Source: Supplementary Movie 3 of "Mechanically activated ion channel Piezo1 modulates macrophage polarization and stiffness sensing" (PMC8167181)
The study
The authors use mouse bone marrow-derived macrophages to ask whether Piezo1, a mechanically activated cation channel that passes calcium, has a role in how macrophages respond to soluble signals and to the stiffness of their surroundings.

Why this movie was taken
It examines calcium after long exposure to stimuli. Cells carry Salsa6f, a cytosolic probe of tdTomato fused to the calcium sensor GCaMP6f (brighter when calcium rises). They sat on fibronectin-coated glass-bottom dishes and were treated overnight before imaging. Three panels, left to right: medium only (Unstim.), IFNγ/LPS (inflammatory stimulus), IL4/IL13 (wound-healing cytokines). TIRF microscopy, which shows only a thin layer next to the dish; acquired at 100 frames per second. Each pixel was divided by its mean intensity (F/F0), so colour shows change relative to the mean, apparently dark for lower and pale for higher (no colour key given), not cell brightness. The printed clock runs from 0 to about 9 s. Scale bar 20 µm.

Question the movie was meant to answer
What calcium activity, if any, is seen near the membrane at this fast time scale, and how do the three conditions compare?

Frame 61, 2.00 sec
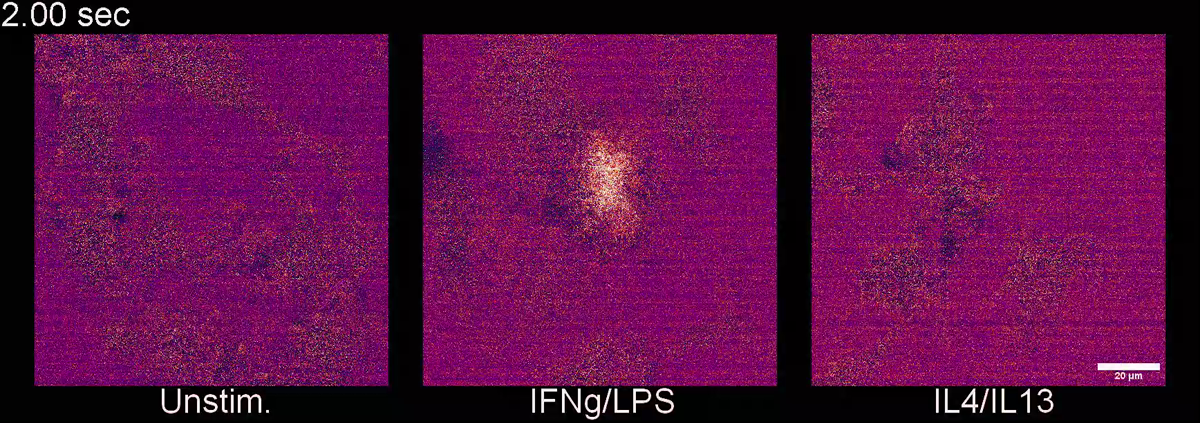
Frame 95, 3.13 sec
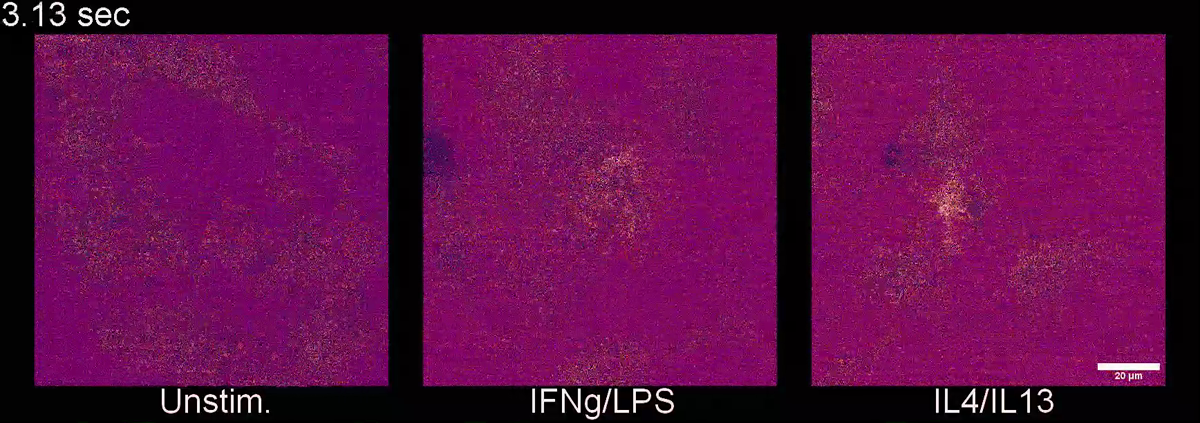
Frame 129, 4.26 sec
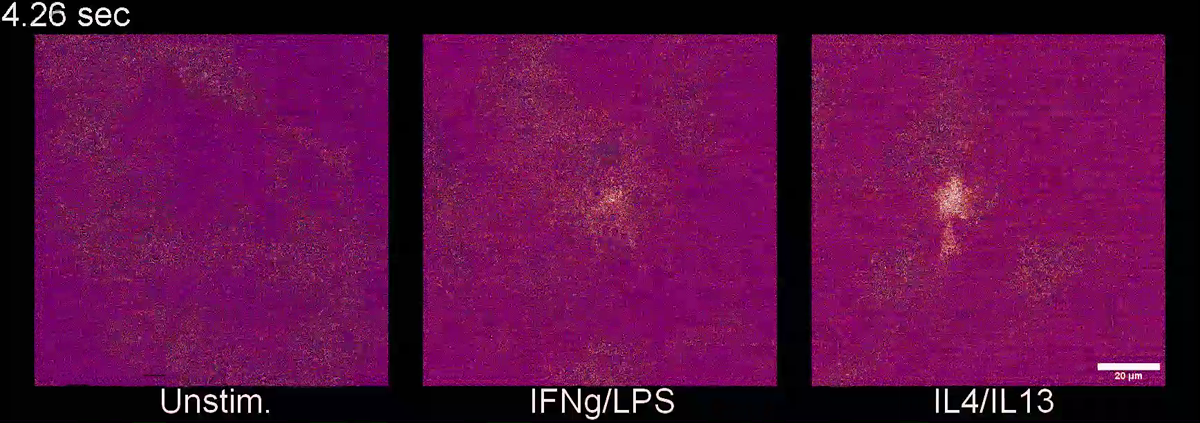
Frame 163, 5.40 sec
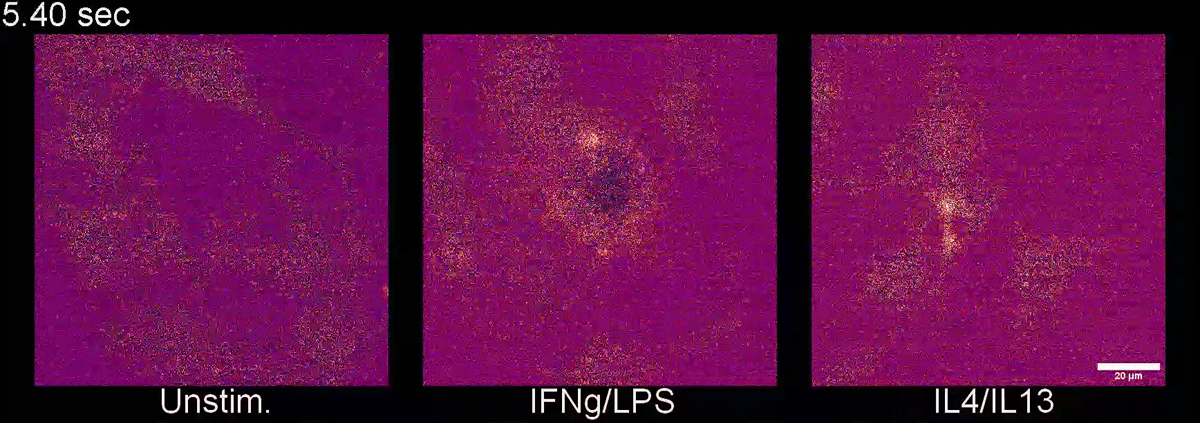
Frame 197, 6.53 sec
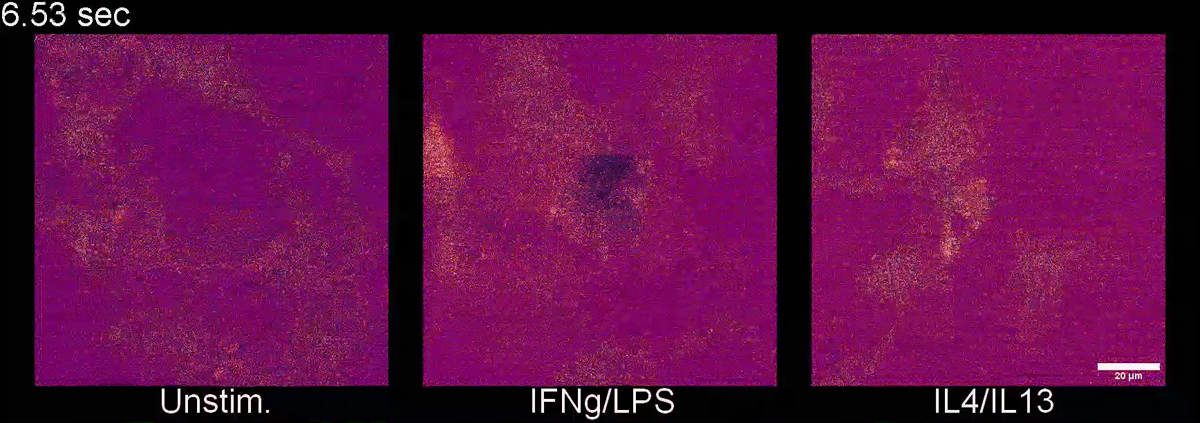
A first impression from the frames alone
A marginal flash abuts a central drop, with a sharp border between them. Seen: at 3.56 s a small bright site lies directly against a zone well below its mean; by 3.83 s the flash is gone and the low zone has largely recovered. At 5.36 to 5.40 s a bright spot near the same margin again borders a newly low centre. Counterexample: the flash near 4.8 s occurs while the centre is not low. Established: free calcium should cross a few micrometres quickly and blur such a border. Inference: the pairing could be a local contraction or rocking that presses the margin to the glass and lifts the centre, with or without stretch-gated calcium entry; a diffusion barrier such as the nucleus or packed organelles; or a centre merely resting below a mean inflated by earlier peaks.

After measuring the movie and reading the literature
Brief calcium flash beside a quiet zone
In one macrophage treated overnight with inflammatory stimuli, two of seven brief flashes appeared beside a dark central zone, most likely a local calcium flicker next to a region already fading to its quiet level, although a small vertical movement of the cell was not tested.

What could not be tested comes first. The movie shows no tdTomato channel, so a small vertical movement of the cell cannot be separated from calcium. Everything below concerns one cell in one field.

The bright-beside-dark picture is real. At 3.56 s a patch flashes about 9 µm from a zone below its own mean, both far above noise, and most of it is gone a quarter second later. At 5.40 s a second site about 5 µm away repeats the pairing. It is not the rule: the centre was low in 2 of 7 flashes and the core in 3 of 7.

The site is not the cell margin. Frame-to-frame noise gives a rough picture of the cell and places both sites inside it, on the shoulder of a bright patch well away from the nucleus. The border is about 4 µm wide rather than sharp. In the first event brightness spreads across it; in the second it does not, and the dark zone deepens as the flash fades. My earlier claim that ordinary diffusion explains both is withdrawn.

The most likely account, about 65%, is a local flicker beside a zone returning to its quiet level. In both pairings the dark zone was declining before the flash. The zone had very large peaks earlier, which raise the mean used for normalisation. Measured against each pixel's 20th percentile, the dark zone disappears at the flash peaks, although this test is partly circular and the median does not remove it.

Some measurements speak against this. After event 2 the core falls below its usual quiet level. After frame 100, site 2 and the core move weakly in opposite directions with the two faster filters but not the slowest, mainly through one event. The positive coupling of site 1 and centre is largely carried by earlier peaks and is borderline after frame 100. Rocking or contraction therefore keeps about 20%. Sideways motion fits poorly: 5-14% of the pattern, against 53% for a simulated one-pixel shift.

The source paper plots flickers as centroids clustered at what looks like this site (matched by eye) but does not discuss the dark zone. Ellefsen 2019 reports local Piezo1 flickers kept local by restricted diffusion; store-release puffs are an alternative. Which channel acts here is untested. The two other movies opened are too slow to help.

Conclusion: a known kind of flicker, with dark contrast probably from normalisation. Decisive test: green/red ratio from a quiet baseline across many flashes.

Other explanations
1. Local contraction or rocking (about 20%, raised). For: both pairings; fast antiphase of site 2 with core after frame 100; slight extra centre dip in event 1. Against: 5 of 7 flashes occur with the centre above its mean; sideways motion explains R2 0.14 and 0.05, while a synthetic 1 px shift gives 0.53 (a 0.5 px shift gives 0.16, but with a peak of about 5 against +46); averaged cell position moves at most 0.4 px. Vertical motion is untested.

2. Barrier or calcium sink between the zones (about 8%). For: event 2 border does not move in. Against: event 1 does cross; frames 61 and 79 peak in both zones; nucleus lies about 25 µm away.

3. Slow bleaching or height drift making the centre dark late (about 5%). For: PC1 (50% of variance) is a slow centre-versus-surround trend; Fig. 2j IFNγ/LPS traces fall over time. Against: centre recovers to high values at frame 212.

4. Codec or colour artefact (about 2%). Frame-difference jumps come every 60 frames, near 61, 121, 181 and 241, not at 108 or 163; luminance is not clipped.

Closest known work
PMC8167181 (source, opened): same flickers as centroids and frequency; dark neighbour not described. Nearest other paper: PMC6685976, Ellefsen 2019 (opened, passages): TIRF Piezo1 flickers near high traction, stated to stay local because cytosolic calcium diffusion is restricted. Same: local flash that need not fill its surroundings. Differs: fibroblasts and stem cells, F0 from the first ~100 frames, no dark neighbour. PMC7253181 (opened, passages): store-release puffs over global signals in TIRF in HEK cells, with filtering to separate them; an alternative source. PMC6127726 and PMC9518861: openings only. Left as new: only the description of two flashes beside a dark zone in one macrophage, which has an ordinary likely cause.

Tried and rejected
A general antiphase rule: not found over the whole movie, though site 2 shows weak antiphase after frame 100; site 1-site 2 coupling (0.50-0.64) shows the measure can detect a relation. Flash-triggered centre step: mean +15.8 over 8 picks, with frames 108 and 109 the same event; mean hides falls in 3 of 7 events. Free diffusion as the full account: rough Gaussian fits (R2 0.4-0.6) spread in event 1, but fits fail after frame 166 in event 2 and its border does not advance, so I withdraw the estimate of a diffusion coefficient. Sideways motion: poor fit with synthetic controls. First background-relative traces carried a noise offset; recomputed.

